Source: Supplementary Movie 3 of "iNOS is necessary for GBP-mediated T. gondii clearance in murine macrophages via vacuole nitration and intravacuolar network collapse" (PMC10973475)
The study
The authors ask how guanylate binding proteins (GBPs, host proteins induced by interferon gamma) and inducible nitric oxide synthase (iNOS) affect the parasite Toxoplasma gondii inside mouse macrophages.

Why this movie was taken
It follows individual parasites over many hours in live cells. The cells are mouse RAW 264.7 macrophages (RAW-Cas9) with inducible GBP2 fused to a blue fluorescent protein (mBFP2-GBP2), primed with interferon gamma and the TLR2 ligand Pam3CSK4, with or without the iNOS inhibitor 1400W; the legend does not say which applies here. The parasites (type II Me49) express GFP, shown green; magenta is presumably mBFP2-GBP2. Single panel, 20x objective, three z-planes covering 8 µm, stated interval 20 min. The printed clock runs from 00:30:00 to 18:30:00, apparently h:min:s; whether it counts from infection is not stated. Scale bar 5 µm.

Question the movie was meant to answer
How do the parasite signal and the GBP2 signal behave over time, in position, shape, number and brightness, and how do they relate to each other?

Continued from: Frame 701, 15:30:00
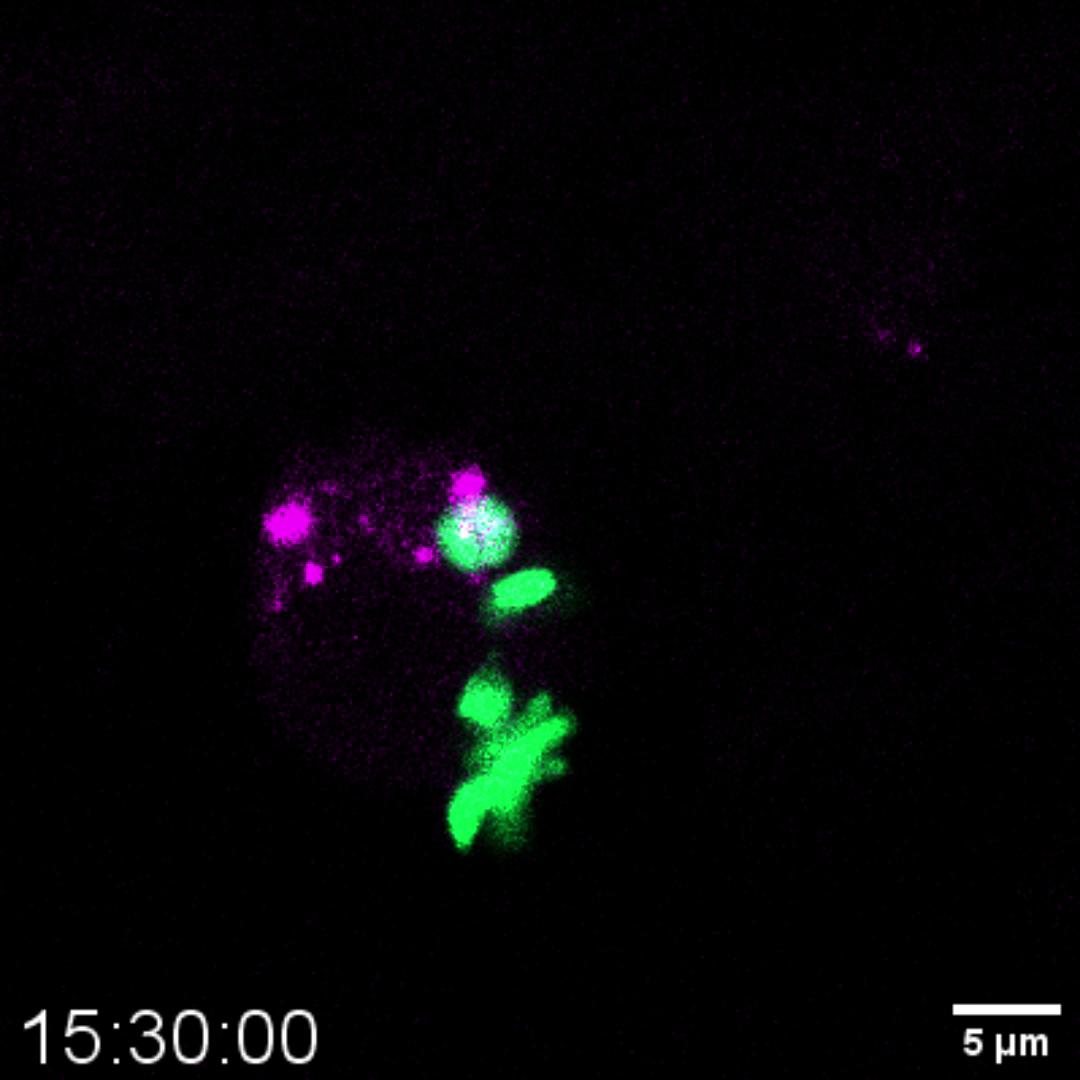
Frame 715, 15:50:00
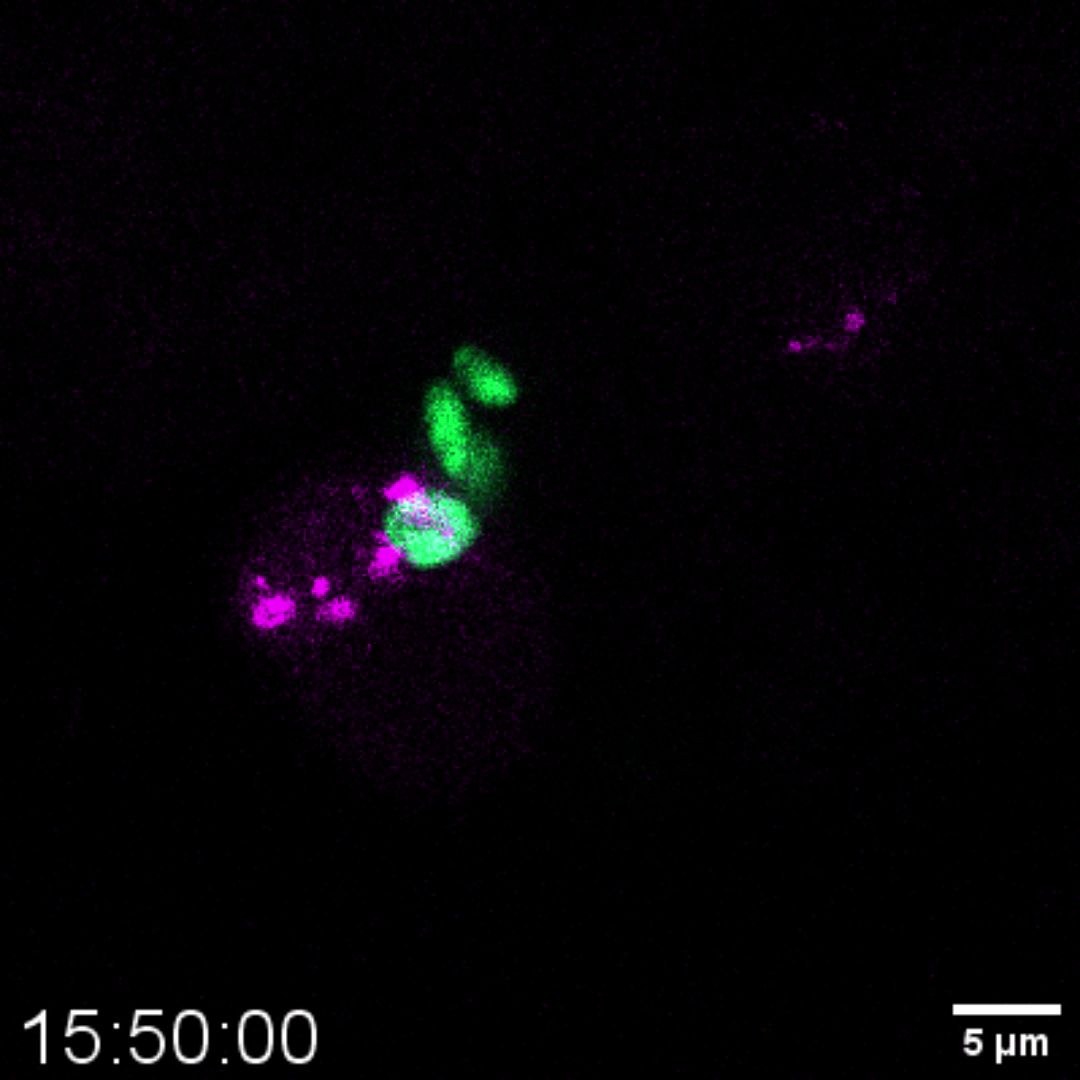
The macrophage keeps the GBP2-marked parasite without destroying it. The parasite still holds GFP, now in an oval of about 4.2 by 3.6 µm and about as bright as in the neighbouring uncoated parasites, so its cytoplasm appears retained.

GBP2 now forms two clumps against the side facing the host interior, and a streak runs from one across the parasite. GFP is lower along this streak and stronger on either side, as it was along the band at 14:50. GBP2 lying in a cleft between two closely packed parasites would explain this; a surface fold of one parasite, or GBP2 inside it after a local breach, would also fit. A membrane patch merely above or below explains the lower GFP less well.

The fan of parasites has gone. Two clear uncoated parasites and one blurred one now lie just outside the host, right next to the GBP2-marked vacuole, without GBP2. They are probably extracellular and moved by gliding, consistent with dispersal after egress, though they could be new arrivals.

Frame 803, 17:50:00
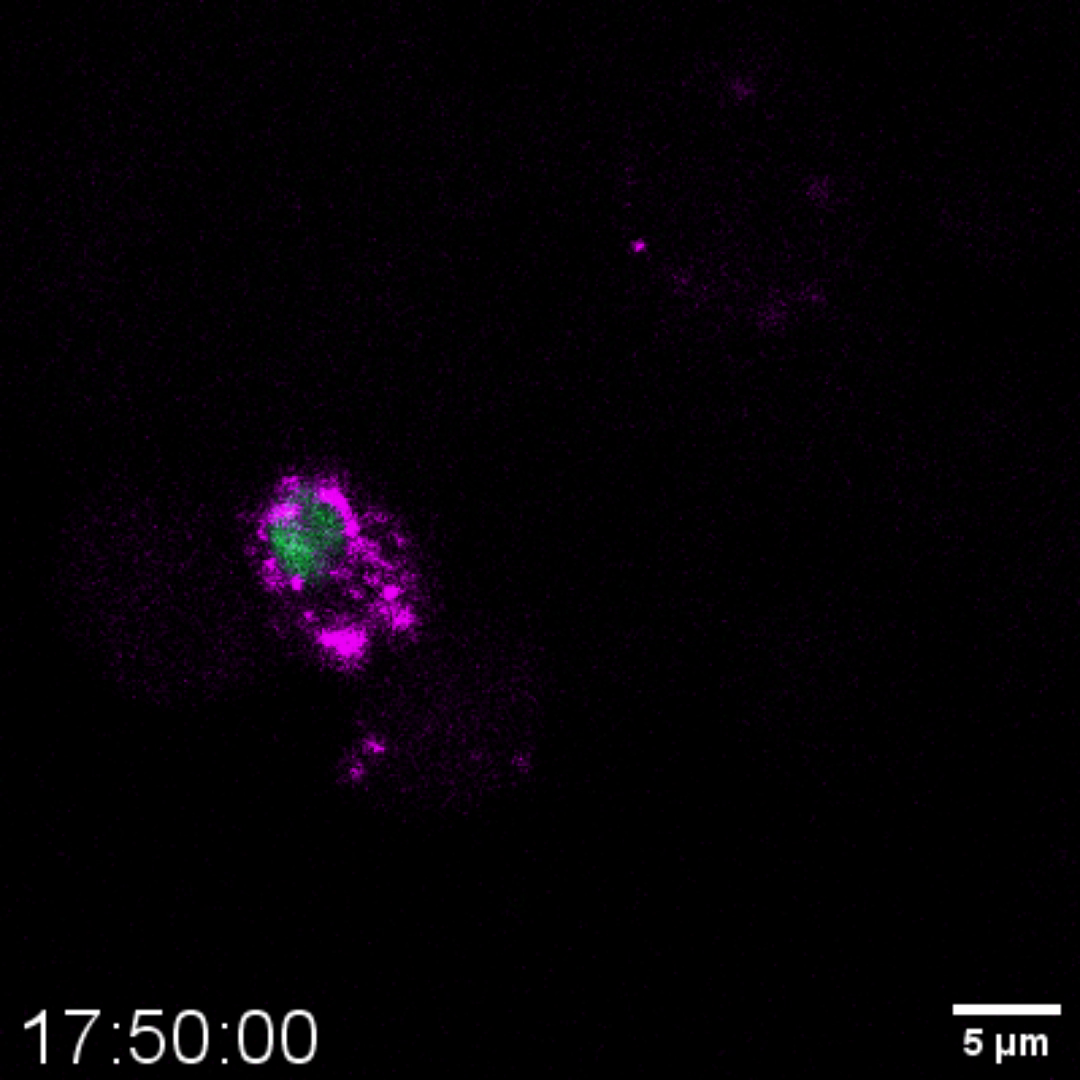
The macrophage is drawing its GBP2 in around the parasite, but still has not eliminated it. By 16:10 the two clumps have become a cap on the side facing the cell edge. From 16:50 GBP2 sits in more, smaller clumps around the parasite, and by 17:50 these form a broken rim within a GBP2-rich zone about 8 by 9 µm. This could be vesicle-bound or aggregated GBP2 gathering on the vacuole, though the host's own contraction could crowd it there.

The parasite's GFP fades until 16:50, returns by 17:10, is brightest as an oval at 17:30, then dims again, so this last fade does not show leakage. A darker cleft divides the GFP into two unequal parts from 17:10 to 17:50, which again suggests two closely packed parasites. The 17:30 core, cleft included, holds little GBP2, which favours GBP2 on or between parasites over GBP2 inside them.

The host's outline changes late: two faint GBP2-positive areas flank the compact zone. They could be host lobes, neighbours or division products. One uncoated parasite overlaps the GBP2 cap at 16:30 but gains no shell, and the uncoated ones fade from view by 17:30; their fate is unknown.

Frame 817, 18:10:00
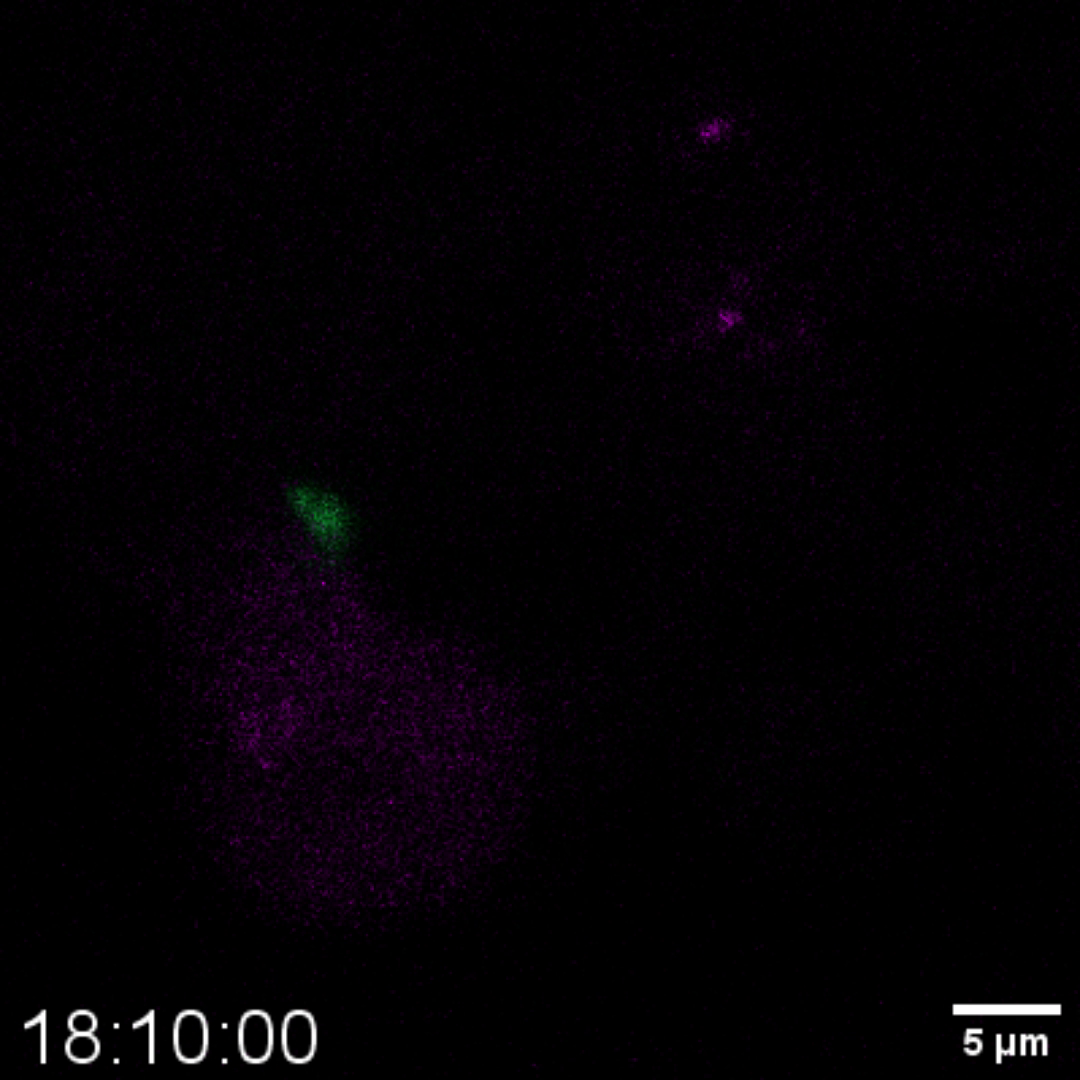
The macrophage's GBP2 and the parasite signal have come apart. A GFP-positive body about 4 µm long, angular and tapered, lies within about 1 µm of where the coated parasite was, but now at the host's narrowed edge, and no GBP2 clump or rim surrounds it. The strong GBP2 zone is gone. The host keeps only diffuse cytoplasmic GBP2 and a faint patch about 3 µm across, some 10 µm from the GFP body.

In earlier disappearances GFP faded along with the coat, so this is different. The parasite may have left its GBP2-rich surroundings, perhaps by egress, or one of the uncoated parasites may have come into view while the coated one lies out of focus. Blurred puncta in the neighbour suggest a focal shift, which could hide GBP2 above or below. Coat disassembly is possible, but the cytoplasm does not brighten strikingly.

The areas flanking the zone at 17:50 now look continuous, favouring lobes of one host, though overlapping cells remain possible.

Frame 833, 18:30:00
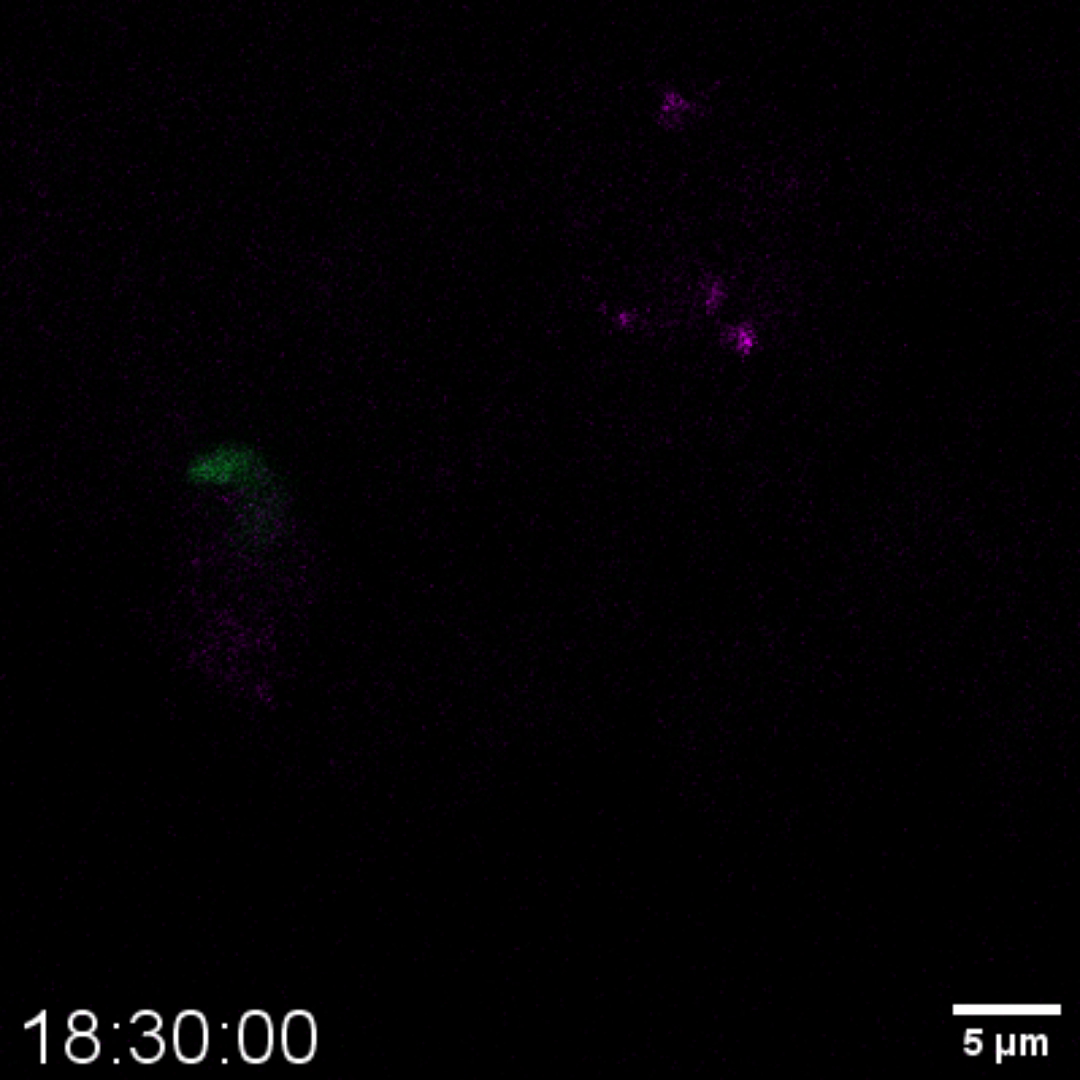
The host macrophage loses most of its visible cytoplasmic GBP2 within 20 minutes, while a GFP-positive parasite persists beside what is left. The rounded cell body, about 15 µm wide, is gone, and only a faint GBP2 strip about 5 µm wide remains. The neighbour's puncta are sharper, so general loss of detection is unlikely. Host rupture, releasing soluble GBP2, would fit; in other interferon-primed cells, breakage of attacked vacuoles is followed by necrotic host death and loss of cytosolic markers (PMC2629126). The cell could also have retracted, detached or left focus. Departure of a second, overlapping cell is possible too, which weakens my 18:10 preference for lobes of one host.

The parasite has moved about 5 µm and now forms an arc roughly 6–7 µm long, with a dimmer limb bending toward the GBP2 strip. That resembles a flexing tachyzoite or two overlapping ones, and modestly favours egress, although its identity with the coated parasite cannot be traced.

No GBP2 shell surrounds it. Egress from a failing host is the likeliest reading at this point, but it is not directly seen.

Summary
Interferon gamma arms macrophages with GBP2, which gathers on vacuole membranes around Toxoplasma and, in other work, helps break them open and can reach the parasite surface (PMC4786432). At 00:30 the parasite here was smooth and uncoated. At 00:50 it touched the macrophage, and by 01:10 GBP2 enclosed it. At 03:10 the GFP body had two lobes, labelled "Divide" by the authors, and lobes or notches recurred at 04:10, 05:10 and 10:30–11:10. The host carried a compact, 5–6.5 µm complex for hours. Both signals blurred at 06:10–07:50 and returned by 08:10–08:30, probably through focus changes. From 11:30 the shell budded and broke into clumps. GFP nearly disappeared by 13:50 and returned from 14:10, and at 14:50 and 17:10–17:50 a cleft divided it. Bright uncoated parasites, probably freshly egressed elsewhere, reached the host at 14:30–15:10. GBP2 clumps gathered again by 17:50. At 18:10–18:30 a GFP-positive body lay free of a GBP2 shell while the host's GBP2 signal shrank to a strip. From 18:50 it became a bright arc 6–8 µm long, and by 19:30 a constriction marked off two slender bodies beside the strip, labelled "Egress of 2 parasites". The movie therefore fits a coated parasite that divided once, survived more than 16 hours of GBP2 contact and left, although egress falls between frames.

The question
The movie answers most of it. GBP2 appears on one parasite between 00:50 and 01:10, probably from host stores, then travels with it as a shell, cap or cluster until about 17:50. The shell is closed in most in-focus frames until 11:30 and fragments at 11:30–13:10. GFP shifts between tapered, oval, two-lobed and rounded forms, and its fades at 01:30, 05:50–08:10 and 13:10–13:50 all reverse, so a fade alone does not report death. In the study's killed example, by contrast, GFP vanishes while GBP2 condenses into a solid body. Number probably goes from one to two: lobes and clefts suggest it, and two bodies are seen at the end, but two parasites are never cleanly separated inside the vacuole. Uncoated parasites nearby never gain a shell. Whether GBP2 enters the parasite stays unresolved; at 15:50 GBP2 could as well lie between two parasites. The final pair cannot be traced frame to frame, so uncoated parasites that were last seen at the same edge until about 17:10 remain an alternative source.

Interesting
First, large GBP2 bodies dwindled as the coat formed (00:30–01:30), and the last one apparently merged with it by 02:30. Macrophages may hold preassembled GBP2 for rapid delivery. Confidence is low to moderate, because bodies could leave focus. Photoconverting GBP2 in these bodies before infection would test transfer.

Second, the coat budded and fragmented at 11:30–13:10, while GFP was bright again at 12:50 and from 14:50. In other cells a ruptured vacuole leaves the parasite permeable within 20–40 minutes (PMC2629126), so shedding of GBP2 without lethal rupture is likelier. Confidence is moderate for fragmentation and low for the cause. Labelled vacuole membrane, a cytosolic galectin reporter of membrane damage and full-depth imaging would help.

Third, after the GBP2-rich zone of 17:50, a shell-free GFP body at 18:10 and two slender bodies by 19:30 lay beside a shrunken host signal. In the study's other egress movie a compact GBP2 remnant stayed in the host; here none is visible, which fits host collapse or a shift in focus. Confidence is moderate for egress and low for its trigger. A membrane-rupture dye, a host membrane marker and uniquely labelled parasites would test this.

